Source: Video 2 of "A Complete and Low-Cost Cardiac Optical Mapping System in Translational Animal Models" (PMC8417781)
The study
The authors build an inexpensive optical mapping system and test it on isolated, Langendorff-perfused rabbit and pig hearts, recording voltage or calcium signals with fluorescent dyes and a high-speed CMOS camera.

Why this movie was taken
It shows voltage imaging of rabbit heart under two rhythms: paced (left panel) and ventricular fibrillation (right panel), which was induced with a 9 V battery or rapid pacing. Hearts were loaded with the voltage-sensitive dye di-4-ANBDQBS, excited with red LEDs, and given blebbistatin to minimize contraction. The normalized, inverted signal is overlaid in colour on the heart's anatomy: bright areas are depolarized, dark areas repolarized. Whether flecainide was present, and the pacing cycle length, are not stated for this movie. Each panel has its own clock, from 0 to about 2550 ms over 320 frames (about 8 ms per frame). No scale bar.

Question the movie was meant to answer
How does electrical activity move over the heart surface in each of the two rhythms?

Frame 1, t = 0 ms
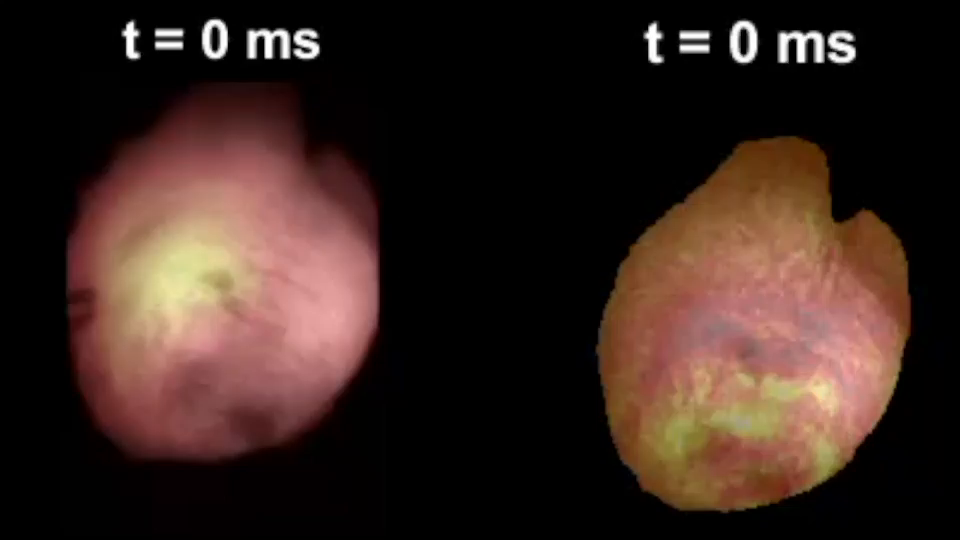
These are Langendorff-perfused rabbit ventricles, seen as sheets of cardiomyocytes coupled by gap junctions. Normally, sodium channels fire the upstroke in each cell, current passing through the junctions brings its neighbours to threshold, and calcium current holds a plateau until potassium currents repolarize the membrane. Because recovering cells are refractory, a paced wave normally crosses the muscle once and dies out. Di-4-ANBDQBS reports membrane voltage, and blebbistatin blocks myosin, so the signal follows electrical activity with little motion. The experiment compares this orderly spread with fibrillation, in which waves re-enter tissue that has recovered.

In the paced heart, myocytes in one smooth, continuous patch on the ventricular flank are depolarized while the rest of the visible surface is not. This is probably a young wave growing from the pacing site, though a single frame cannot exclude the last tissue to repolarize.

In the fibrillating heart, depolarized myocytes form a ragged, broken band across the ventricles toward the probable apex, with repolarized muscle on both sides of it. Excited and recovered tissue therefore coexist in fragments, as expected when several wavefronts, or one folded wave, share the surface. Direction of travel and any re-entry cannot yet be judged.

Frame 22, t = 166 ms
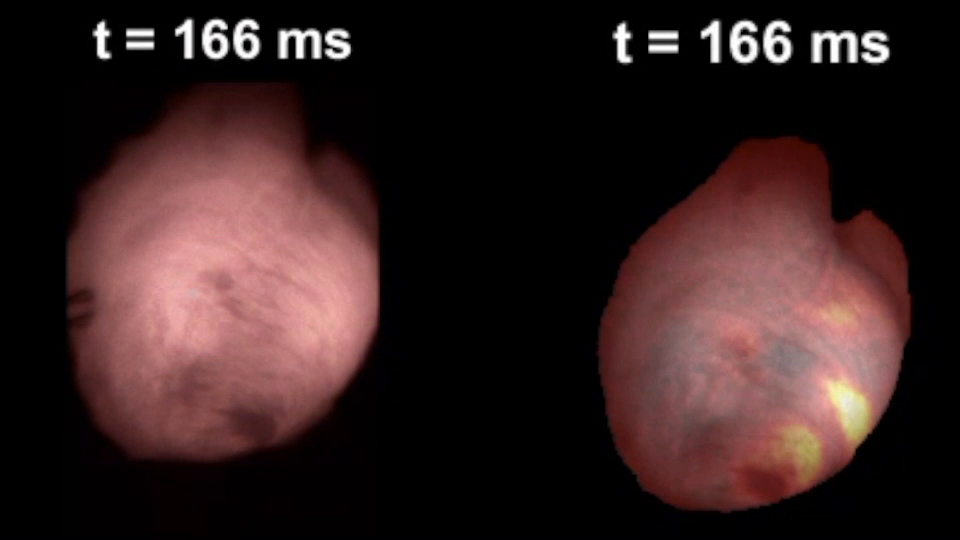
The paced ventricles complete one action potential as a single wave. The early patch spreads across almost the whole visible ventricle within about 28 ms, confirming that it was a young wave, and sodium current passed through gap junctions probably drives this speed. The myocytes then stay depolarized together, presumably on calcium current. Each cell recovers gradually: the first-excited flank and the base fade by about 77–109 ms, the opposite flank last, and the surface is at rest by about 142 ms. Recovery thus roughly follows activation order, leaving no excited tissue to re-enter.

The fibrillating ventricles never act together. The apical band fades by 22–30 ms while a separate patch arises in repolarized muscle nearer the base and widens into a mid-ventricular band by 54 ms. No front visibly leads into it, so a wave surfacing from deeper muscle is plausible, though faint surface conduction could be missed. The band then drifts toward the opposite flank, and a compact flank patch appears by 102 ms. Muscle near the first apical band is depolarized again at 142 ms, before activity moves to the flank and apex. This repeated excitation also fits re-entry, but no complete circuit is visible.

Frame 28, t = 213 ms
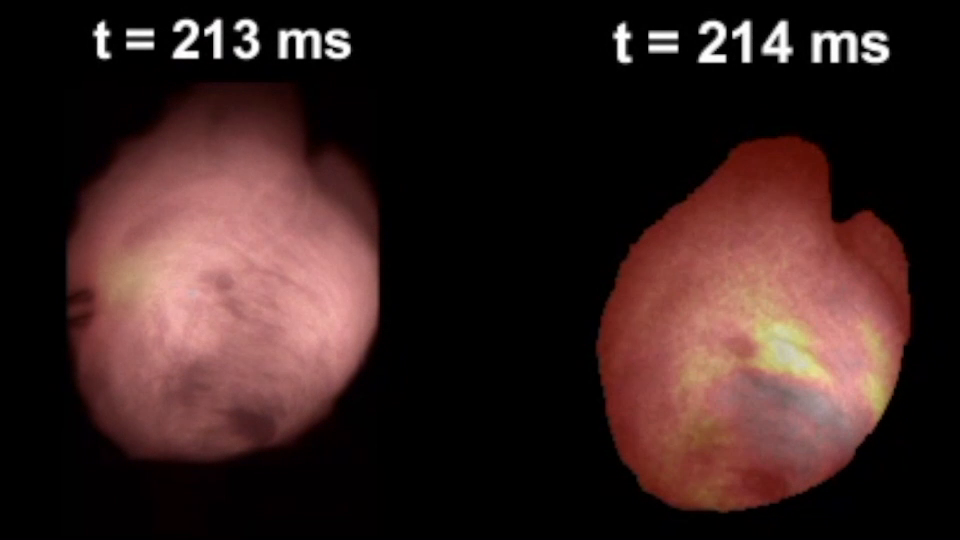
The paced ventricles rest for about 60 ms and then start a new beat. A faint patch of depolarized myocytes appears on the first-excited flank at 206 ms and has grown by 213 ms, beside what is probably the pacing electrode. This supports pacing from that site. The patch is still much smaller than the one at t = 0, so that first beat was already well under way when the movie began, and the cycle must be longer than 213 ms. The quiet interval probably lets sodium channels recover before the next stimulus.

In the fibrillating heart, the flank wave travels to mid-ventricle as a compact band, leaving repolarized muscle behind it. It covers only about a quarter of the heart's width in 48 ms, two to three times slower than the paced wave, probably because it meets partly refractory muscle. The apical wave sweeps across the apex and weakens, while another appears at the flank edge by 190 ms, behind the first. By 214 ms weaker depolarization links mid-ventricle toward the apex, partly encircling the recovered muscle. That arc fits re-entry, but no closed circuit is visible, and merging separate waves could produce it.

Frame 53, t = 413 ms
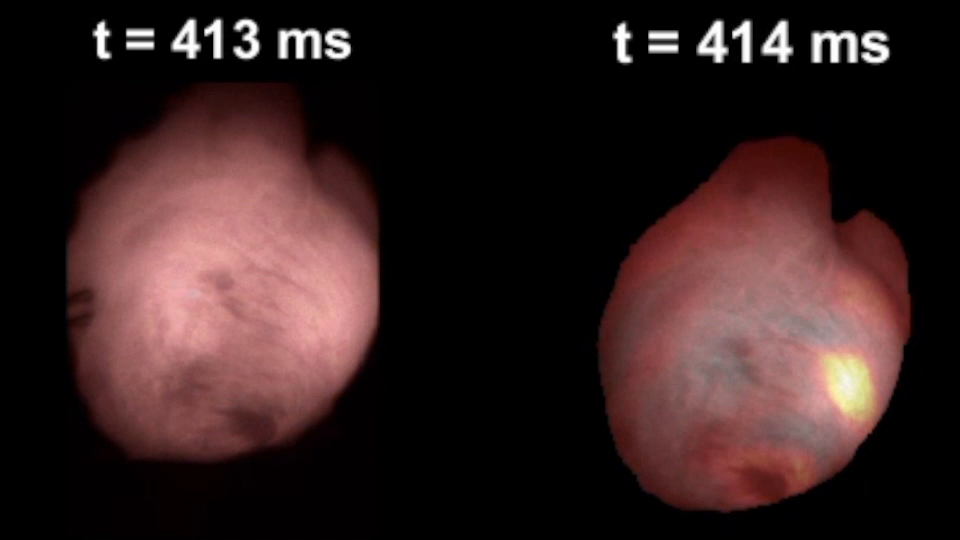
The paced ventricles repeat the same ordered cycle. Depolarization leaves the pacing flank at about 206 ms, crosses mid-ventricle by 245 ms and reaches the opposite flank near 266 ms, a crossing of about 60 ms. Recovery sweeps the same way in only about 30 ms, because action potentials last longest where excitation began, about 115 ms at half-height against 85 ms at the opposite flank. Such an inverse link between activation time and duration is known from other hearts and is attributed partly to current flowing between neighbours during repolarization (PMC3792354). The muscle is at rest by 413 ms.

The fibrillating ventricles keep re-exciting small regions. Between 254 and 286 ms a lower-flank wave moves inward to mid-ventricle, and a broader apical wave appears by 318 ms. A second inward wave crosses the inner flank at 350 ms and fires mid-ventricle at 366–382 ms, about 100–130 ms after the first. At 414 ms another compact flank patch shines amid mostly repolarized muscle. This recurring inward route suggests a semi-stable re-entrant source nearby, perhaps guided by fibre direction, but repeated breakthrough from deeper muscle remains possible.

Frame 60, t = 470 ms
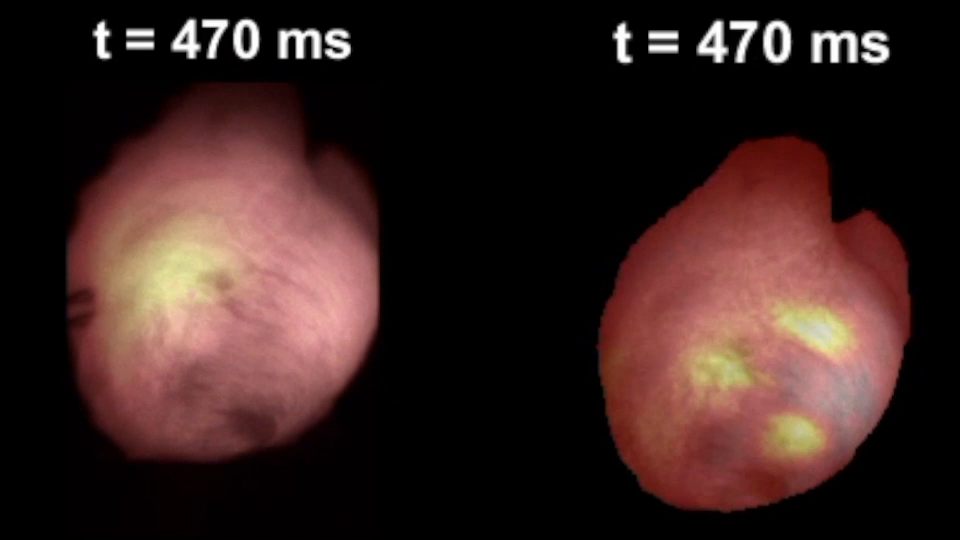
The paced ventricles start a third beat from the same flank: depolarization is faint beside the probable electrode by 445 ms and has spread toward mid-ventricle by 470 ms. The second beat was equally faint at 206 ms, and the pattern at 470 ms matches that at t = 0 two beats earlier, so the cycle is close to 235–240 ms.

In the fibrillating heart, the flank wave again moves inward, also shifting toward the base, while muscle behind it repolarizes. This supports the recurring route. A second wave passes from near the apex to mid-ventricle, so two fronts curve around opposite sides of recovered muscle. Counter-rotating re-entry is one possible reading, but neither front closes a circuit. By 462 ms a third patch arises near the apex, brightening by 470 ms in muscle that had just been repolarized. No wave visibly leads into it, so breakthrough from deeper muscle is plausible there, although faint surface conduction could be missed.

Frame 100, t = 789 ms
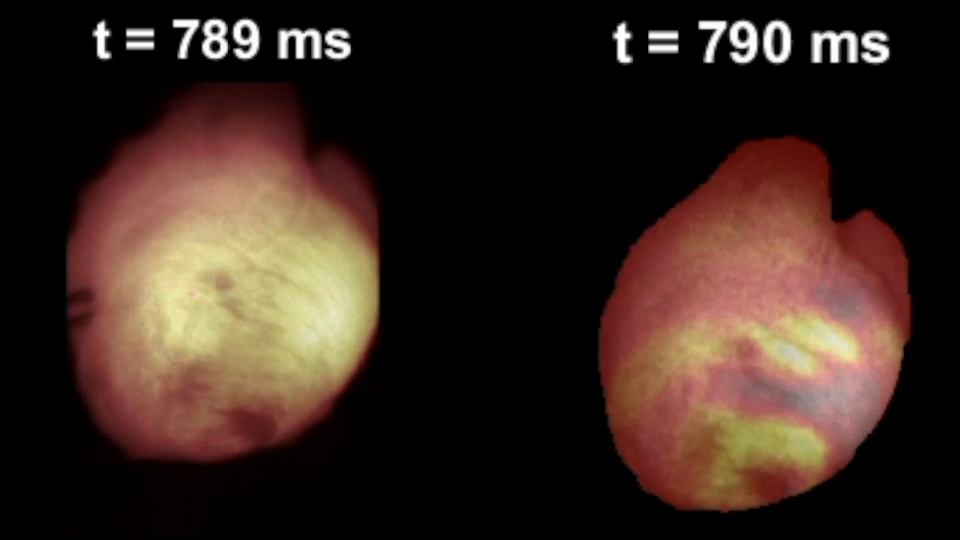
The paced ventricles complete a third beat and start a fourth by the same route. Depolarization fills the surface by 525 ms, the pacing flank again repolarizes first, and the muscle is at rest by 628 ms. The next wave is faint at that flank by 685 ms. Faint onsets at 206, 445 and 685 ms fix the cycle near 240 ms, so each stimulus meets recovered tissue.

In the fibrillating heart, waves climb the flank from its apical end to the base: the lower flank is excited near 511 and 639 ms, and the basal flank near 575 and 695 ms. Both sites repeat after about 120 ms, as does the apex, near 543, 663 and 783 ms, so one semi-stable source probably drives all three. Narrow mid-ventricular streaks at 686 ms probably follow fibres, where conduction is fastest. By 742 ms the flank wave has broken out across the base toward the opposite flank, and by 774–790 ms the arc bends back apically into mid-ventricle while the flank behind it recovers. That sequence turns around mid-ventricle and strengthens surface re-entry, but it has not returned to the flank, so deep breakthrough remains possible.

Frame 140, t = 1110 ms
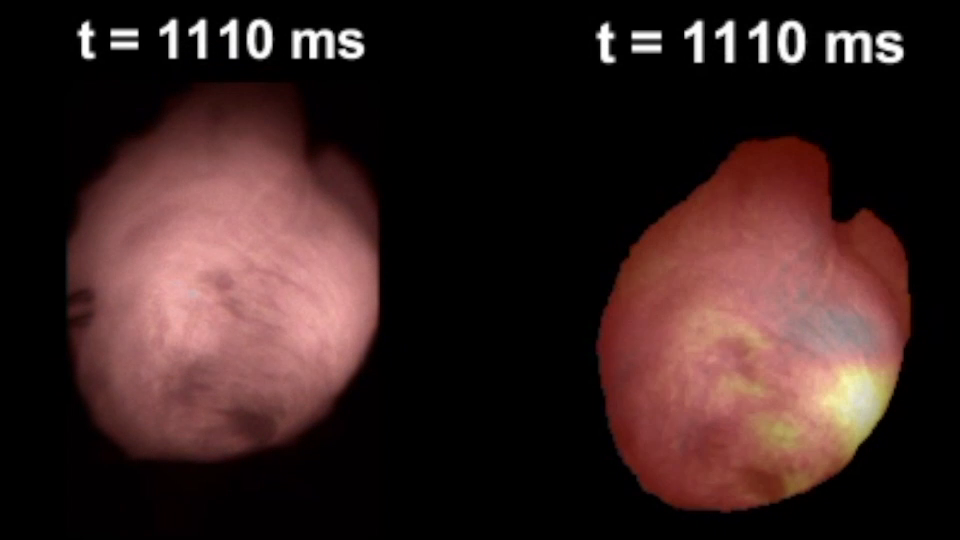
The fibrillating ventricles keep firing the flank about every 120 ms, and each wave travels toward the base. The lower flank depolarizes near 862 ms; that wave moves continuously along the flank by 910 ms to the basal flank by 942 ms and spreads thinly over the base by 974 ms, showing the direction directly. The next starts near 990–1006 ms and reaches the basal flank only as a narrow patch at 1030–1054 ms; a third fills the lower flank at 1110 ms. Broad and narrow waves therefore alternate here, perhaps because the basal flank has not fully recovered after a broad one. The apex keeps the same cycle, near 895 and 1015 ms. Flank myocytes stay depolarized for only about 50–65 ms at half-height, against 85 ms or more in the paced heart. Brief action potentials probably shrink the space each wave needs and allow several to coexist. The weak signal over the whole base at 1054 ms is a normalization effect, since the great vessels brighten equally. No closed circuit is visible, so deep breakthrough remains possible.

The paced ventricles finish their fourth beat, rest by 893 ms, then conduct a fifth from the same flank and rest again by 1110 ms, fitting the 240 ms cycle.

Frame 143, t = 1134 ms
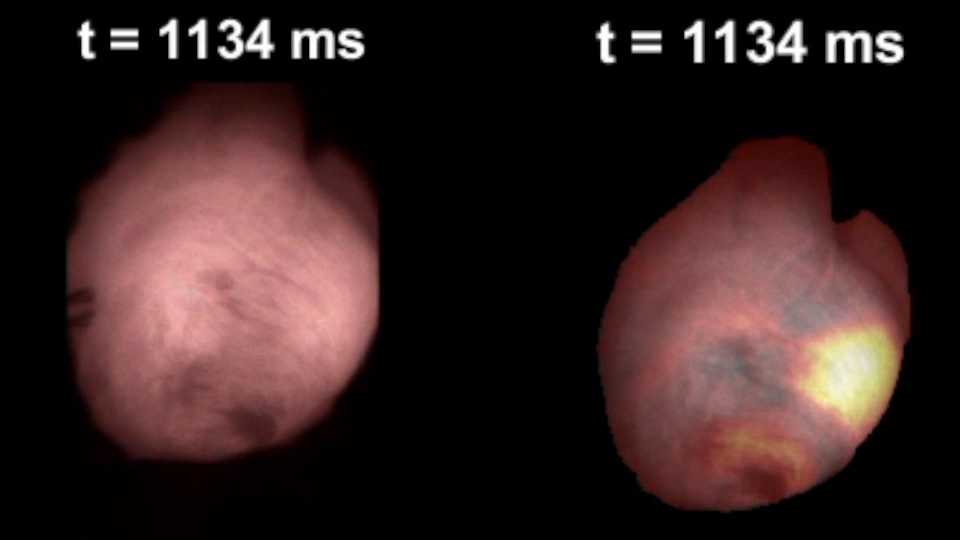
In the fibrillating heart, the lower-flank wave grows and moves toward the base. Between 1110 and 1134 ms its leading edge advances into muscle that was depolarized at 1054 ms and had repolarized by 1110 ms, while its trailing edge on the apical side recovers. This is again the flank-to-base route, now as a broad wave after the narrow one at 1054 ms. Inward spread nearly stops by 1126 ms, at the edge of mid-ventricular muscle that was still weakly depolarized at 1110 ms and has only just recovered. Those myocytes' sodium channels are probably still partly inactivated, so refractoriness may steer the wave baseward, although slow conduction across fibres could contribute.

Near the apex, weak depolarization gathers into an arc, on the 120 ms cycle seen there before. The dark patch it borders stays dark in both panels at all times, so it is surface anatomy that gives little signal and not a core of recovered muscle. Repolarized tissue separates the arc from the flank wave, so neither forms a visible circuit and deep breakthrough remains possible.

The paced ventricles stay at rest, as expected before a stimulus due near 1165 ms on the 240 ms cycle.

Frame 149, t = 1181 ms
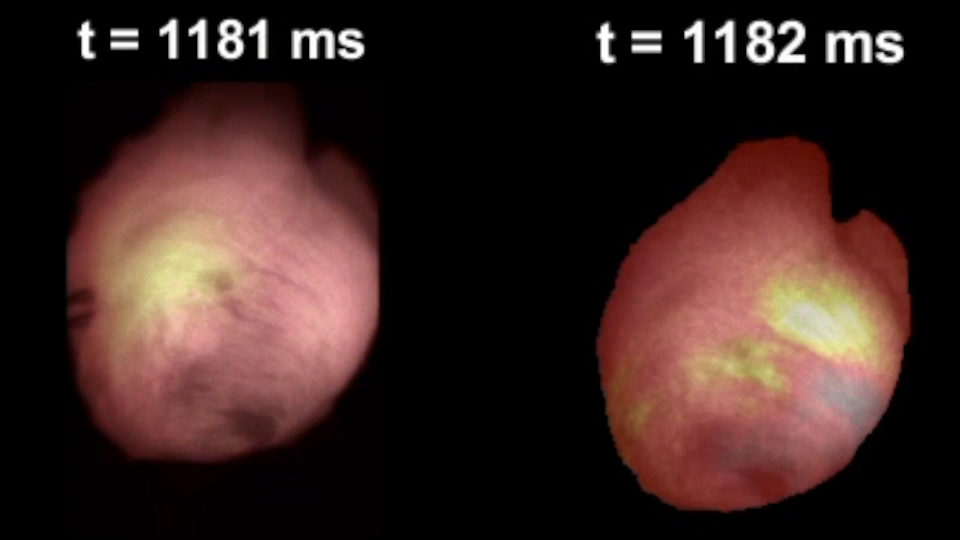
In the fibrillating heart, the flank wave keeps travelling toward the base, and by 1182 ms the lower-flank myocytes it left are repolarized. It also sends a narrow tongue inward, clearest at 1150 ms, which fades by 1166 ms. The sharp inner edge then persists beside mid-ventricular muscle that looks repolarized from 1134 to 1166 ms. Lingering sodium-channel inactivation could still block entry, but such a long standstill makes weak coupling across fibres, or too little current from the wave, more plausible contributors.

At 1174 ms, separate depolarization arises within that quiet muscle, and it strengthens by 1182 ms as another weak patch appears on the opposite flank. No front visibly leads into mid-ventricle, favouring breakthrough from deeper muscle, though faint surface conduction could be missed. The apical arc has faded by 1158 ms without completing a circuit.

The paced ventricles start a sixth beat: depolarization is faint by the electrode at 1157 ms and nears mid-ventricle by 1181 ms, consistent with the roughly 240 ms cycle.

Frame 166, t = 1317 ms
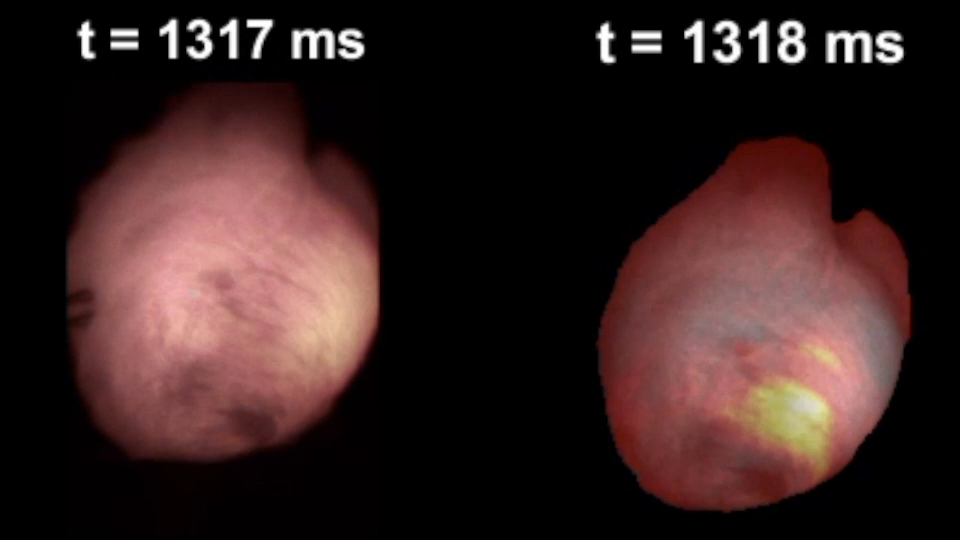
In the fibrillating heart, the strongest activity shifts to mid-ventricle and the apex. The basal flank wave fades by 1222 ms, probably after running out of excitable muscle near the base. The mid-ventricular breakthrough lengthens into streaks toward the lower flank, then depolarization crosses the apex by 1246 ms and reaches the opposite apical flank by 1270 ms. Meanwhile a narrow wave leaves the lower flank at 1222–1238 ms, hugs the flank edge and reaches the basal flank beside the auricle by 1278–1294 ms. The flank-to-base route is thus kept on its 120 ms cycle, again as a narrow wave after a broad one. A small mid-ventricular patch reappears at 1286 ms, and by 1318 ms a broad patch re-excites muscle toward the apex that was depolarized at 1206 ms and had recovered by 1246 ms. This return after about 112 ms could be one turn around the recovered muscle, but no link from the opposite flank is visible, so repeated deep breakthrough fits equally well. The glow over the base and great vessels is a normalization effect.

In the paced heart, the sixth wave reaches the opposite flank by 1228 ms, and only that flank is still depolarized at 1317 ms, again showing that recovery follows activation.

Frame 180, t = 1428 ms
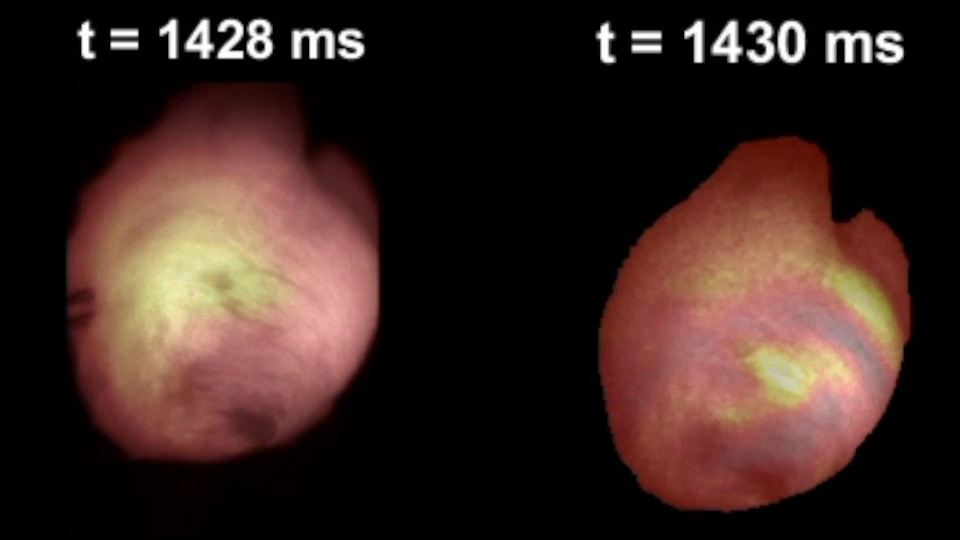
In the fibrillating heart, the flank-to-base route fires again, this time broadly. Mid-ventricular streaks, probably joined by weak activity from the opposite flank, become a broad arc by 1358 ms that drifts baseward and fades. Lower-flank myocytes then depolarize as a compact patch, which travels to the basal flank by 1406–1430 ms with repolarized muscle behind it, about 120 ms after the narrow wave of 1286 ms. Broad and narrow waves continue to alternate on this flank.

At 1406–1414 ms a small patch arises in mid-ventricle, ringed by repolarized muscle, and enlarges by 1430 ms. Similar patches appeared near 1174 and 1294 ms, so mid-ventricle is re-excited about every 120 ms, the same cycle as the flank and apex. With no front visibly leading in, breakthrough from deeper muscle is plausible. The shared period suggests that one source, possibly intramural, drives both regions, though faint surface conduction could be missed.

In the paced heart, the opposite flank is at rest by 1334 ms, and a seventh wave, faint at 1389 ms, reaches mid-ventricle by 1428 ms. Onsets since 206 ms average 237 ms.

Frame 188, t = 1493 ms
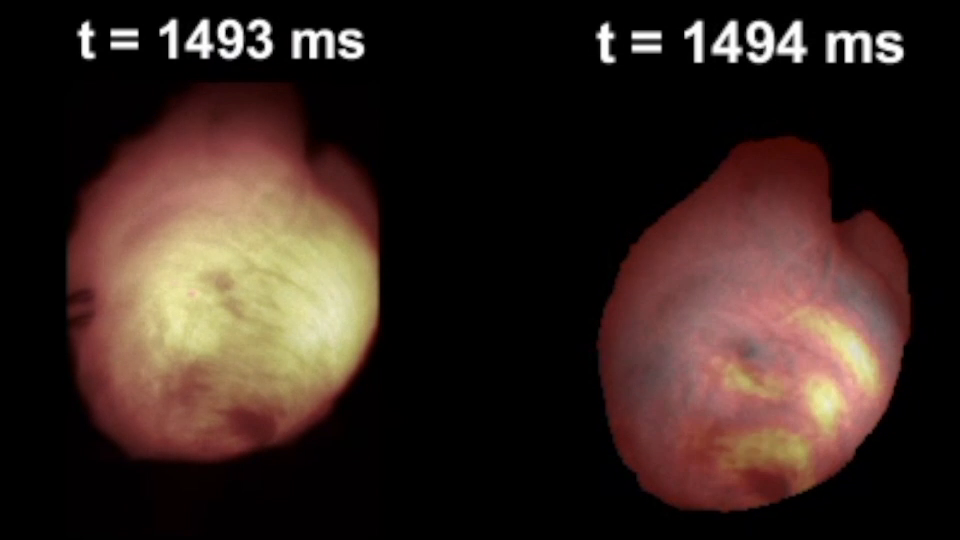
In the fibrillating heart, the mid-ventricular wave now curls around a small centre. Its myocytes are depolarized on the side nearer the lower flank at 1438 ms, with a weaker streak toward the apex, and the two join as an arc toward the base and opposite flank by 1454 ms. By 1470 ms the starting muscle has largely recovered, while a shrinking remnant on the opposite-flank side shifts toward the apex and bends back by 1494 ms. This rotation weakens the case for repeated breakthrough, though the turn is incomplete, part of the arc came from the second streak, and the wave's origin could still be deep. Curvature probably weakens the current each myocyte receives near the centre, slowing the wave there.

Lower-flank myocytes depolarize again from 1454 ms, and by 1494 ms that wave extends toward the recovered basal flank, repeating the flank-to-base route. Separate inner-flank and apical patches keep the rhythm fragmented. The base-wide glow at 1454–1470 ms is a normalization effect.

In the paced heart, the seventh wave reaches the opposite flank by 1461 ms; the pacing flank is already fading by 1493 ms.

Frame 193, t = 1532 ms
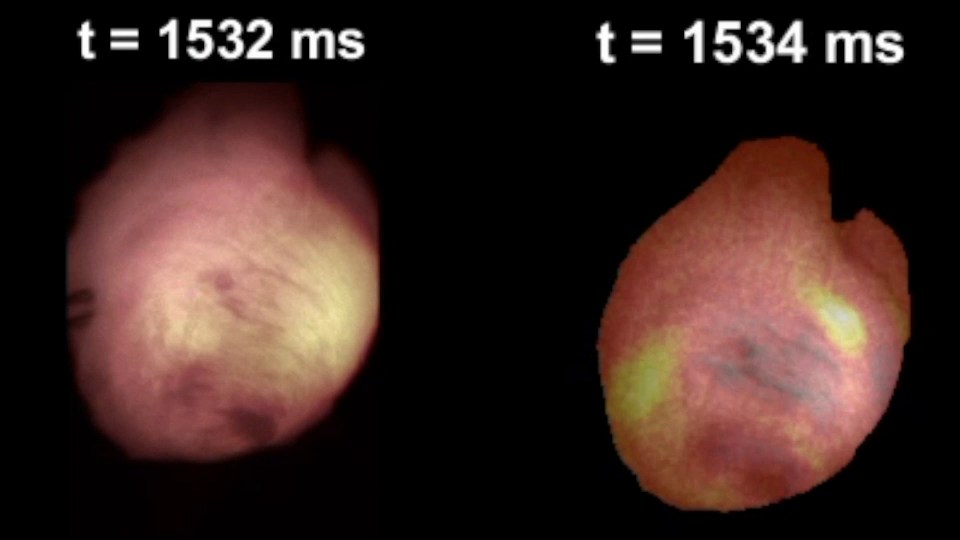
In the fibrillating heart, the mid-ventricular wave fails to complete its turn. By 1502 ms its remnant has stretched into a thin streak toward the inner-flank patch, and by 1526 ms that streak is essentially gone, leaving mid-ventricle repolarized. The curl I called the clearest rotation was therefore transient at best; the remnant probably met tissue just excited by the inner-flank wave and ran out of excitable muscle.

The flank wave condenses and creeps toward the base, its lower end recovering while a weak tail extends ahead. Meanwhile the apical patch fades and myocytes on the opposite flank depolarize, faintly at 1518 ms and clearly by 1534 ms. Weak activity along the apical edge could link the two, but a wave arriving from the hidden surface or deeper muscle fits too. The base-wide glow at 1534 ms is probably a normalization effect.

The paced ventricles repolarize gradually from the pacing flank and base, with the opposite flank still most depolarized at 1532 ms, as in earlier beats.

